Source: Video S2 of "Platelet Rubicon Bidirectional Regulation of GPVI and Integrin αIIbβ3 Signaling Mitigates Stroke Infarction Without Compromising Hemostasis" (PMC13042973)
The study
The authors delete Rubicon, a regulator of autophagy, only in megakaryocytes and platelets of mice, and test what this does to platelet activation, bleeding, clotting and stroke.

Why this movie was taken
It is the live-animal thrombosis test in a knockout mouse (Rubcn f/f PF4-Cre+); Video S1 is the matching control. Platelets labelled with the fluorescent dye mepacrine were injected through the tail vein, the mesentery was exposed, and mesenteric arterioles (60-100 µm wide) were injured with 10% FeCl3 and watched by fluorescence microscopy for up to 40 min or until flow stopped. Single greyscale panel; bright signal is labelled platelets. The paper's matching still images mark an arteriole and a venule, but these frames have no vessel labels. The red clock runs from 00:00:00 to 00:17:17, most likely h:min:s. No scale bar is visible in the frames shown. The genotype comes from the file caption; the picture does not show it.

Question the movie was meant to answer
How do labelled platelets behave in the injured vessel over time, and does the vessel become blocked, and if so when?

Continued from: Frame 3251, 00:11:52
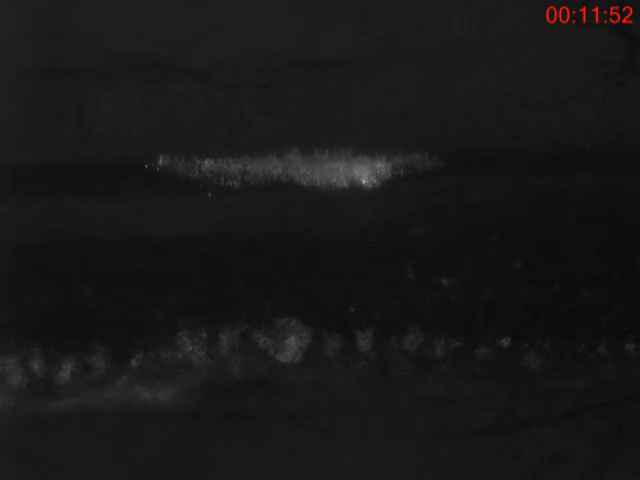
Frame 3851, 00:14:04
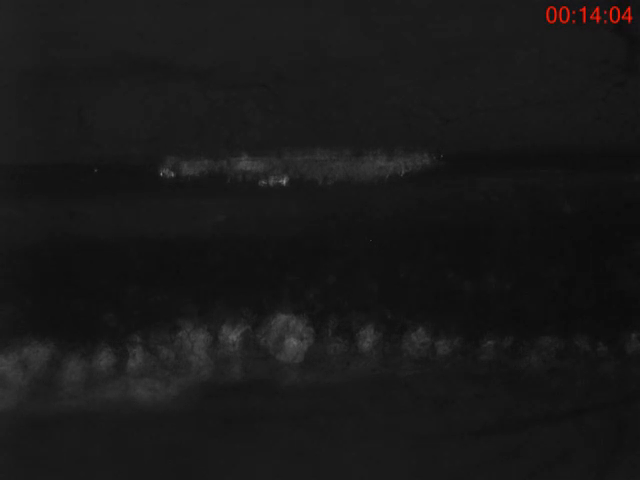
The thrombus in the narrow vessel rebuilds, then loses its dense zone a second time, leaving a flatter, dimmer body on nearly the same footprint. The dense zone brightens and largely holds its place until 12:59, so local recruitment and packing probably made it. Granular platelets meanwhile gather along the lumen-facing margin and the upstream tail. At about 12:45 a band of them rounds up into a clump on the lumen side and slips about one vessel-width downstream within four seconds; most of it has left by 13:04. This is shear stripping weakly bridged platelets from the surface. In other FeCl3-injured arteries, fragments of the shell likewise roll with the flow before detaching (PMC4340400). Most of the other marginal platelets are lost or dim by 13:43, and dense-granule release of mepacrine could add to that fading. A persistent αIIbβ3- and perhaps fibrin-bound core would explain the stable length. By 14:04 small bright clusters have appeared at the near tip and the lumen-facing edge, probably new platelets. Streaks of moving platelets beyond both ends show that flow continues.

In the wide vessel, the largest aggregate stays anchored and several neighbours fill out, strengthening the case for mural adhesion. Its mid-lumen still carries changing faint clusters.

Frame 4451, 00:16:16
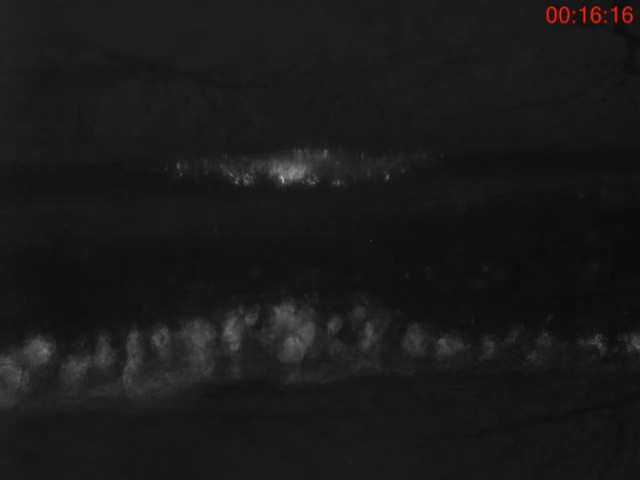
The thrombus in the narrow vessel goes through a third cycle of recruitment and loss, which its αIIbβ3- and perhaps fibrin-bound body survives without sealing the lumen. Bright granular platelets collect first at the near tip, then along the lumen-facing margin. Surface masses now visibly slide downstream: at about 15:01 one clump slips more than a vessel-width in a few seconds and is caught again. By 15:32 platelets form two bulges. The nearer, downstream bulge flattens into a granular band and thins. The other condenses, then creeps downstream from 15:52, becoming the single dense mass at 16:16. Shear dragging a weakly bridged shell along a fixed core explains this, with losses at the downstream end. Such a shell, loosely attached and dependent on ADP acting at P2Y12, is known from other work (PMC4340400). Renewed brightness and recurring streaks of moving platelets show that fresh cells still arrive on flowing blood.

In the wide vessel, the largest aggregate stays anchored and adds lobes until it reaches about the middle of the apparent lumen, and several neighbours become fuller. This steady growth contrasts with the arteriole's turnover, probably because lower venular shear strips away fewer platelets. A channel remains open along the opposite wall.

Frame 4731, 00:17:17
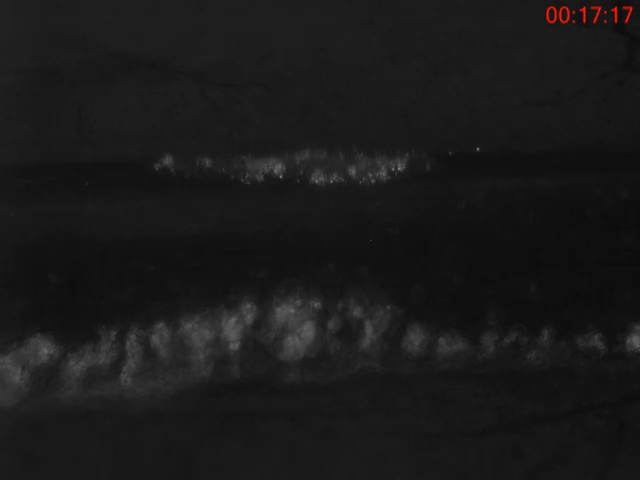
Platelets in the narrow vessel are still being dragged off and replaced when the recording ends, and the lumen is not sealed. The dense mass of 16:16 slips about one vessel-width downstream within a few seconds at about 16:22, creeps on, bulges into the lumen by 16:47, and has flattened into dimmer granular signal by 17:06. A neighbouring clump on the lumen-facing side is present at 16:51 and gone less than two seconds later, so it has embolised, and a second bulge at 16:58 is flat about eight seconds later. Their αIIbβ3 links were probably too few to resist shear. By 17:17 bright granules line much of the lumen-facing margin and one tip, probably fresh platelets on a firmer core.

In the wide vessel, the anchored aggregates keep their places and go on growing slowly into the lumen, while faint clusters still change position in the channel that remains.

Streaks of moving platelets appear in the open lumen on both sides of the thrombus until at least 17:05, and another lies just beyond its downstream tip at 17:12. Blood was therefore still passing seconds before the end, so recording did not stop because flow had ceased, unless it did so in the last few seconds.

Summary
FeCl3-damaged wall catches platelets, and a thrombus grows only when platelet activation and αIIbβ3–fibrinogen bridging outpace shear. In the narrow vessel, probably the arteriole, many platelets sat firmly on one stretch from the start, some for more than a minute, while others came and went, but none accumulated. From about 02:44 one patch began to gain platelets. From this nucleus a thrombus enlarged by 03:28, was nearly continuous by 04:12, and spanned most of the apparent lumen by 07:29, when it met a second deposit downstream. ADP, thromboxane and thrombin probably drove this growth, though none was imaged.

Afterwards the thrombus kept roughly the same footprint while its bright material was lost and rebuilt in repeated rounds (loss at about 07:29–09:07, 10:31–11:52, 12:59–14:30 and after 15:50). From 12:45 clumps visibly slid downstream and broke away from the surface, as expected of a loose shell over a firmer core. In the wide vessel, probably the venule, platelets began to hold on the outer wall at about 07:00. Their aggregates grew until the end, reaching about the middle of the lumen but leaving a channel.

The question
The platelets pass through adhesion without accumulation (00:00–02:44), nucleation (02:44–03:06), rapid growth (03:06–07:29), then loss and rebuilding to 17:17. The vessel was not lastingly blocked. The thrombus spans most of the apparent lumen at 07:29, yet streaks of moving platelets appear in the lumen beyond both ends throughout, until at least 17:05, with one just beyond the downstream tip at 17:12. Continued resupply and an embolus leaving at about 16:52 agree. A stop of flow in the last few seconds, or a brief one earlier between streaks, cannot be excluded. No occlusion time can be assigned.

In the control mouse (Video S1) a thrombus also forms, from about 5 min on its clock, but from about 10 min its texture stays locked in place, whereas here it is renewed within tens of seconds. This would fit a less stable thrombus without Rubicon. It is one animal each, with clocks and vessels not matched, so replicates must decide.

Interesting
1. Bright zones are lost and rebuilt on a stable footprint in two ways. Before about 12 min they fade from the downstream side without moving; later, clumps slide and embolise. The sliding is certain, but the early fading could be erosion, dye release or thinning. In other mice, defective dense-granule secretion leaves thrombus size nearly normal but increases embolisation (PMC4340400), so ADP release is worth testing here. A non-secreted platelet label with P-selectin and fibrin markers, and emboli counted downstream, would separate these.

2. Rounded, partly separate aggregates build along only the outer wall of the wide vessel, and steadily. Lower venular shear could explain the steadiness, and uneven FeCl3 exposure or focus the one-sidedness. Anchoring is certain, but composition is not, since mepacrine can label leukocytes. Ly6G and CD41 antibodies with optical sectioning would test this.

3. Platelets held firmly for more than two minutes before any of them recruited others, and growth then began at one small patch. Adhesion alone is therefore not enough, and a local activation threshold is likely. I am confident in the sequence, but not in the mechanism. Platelet calcium imaging, with P2Y12 or thrombin inhibitors, would show whether that patch activates first and which signal it needs.

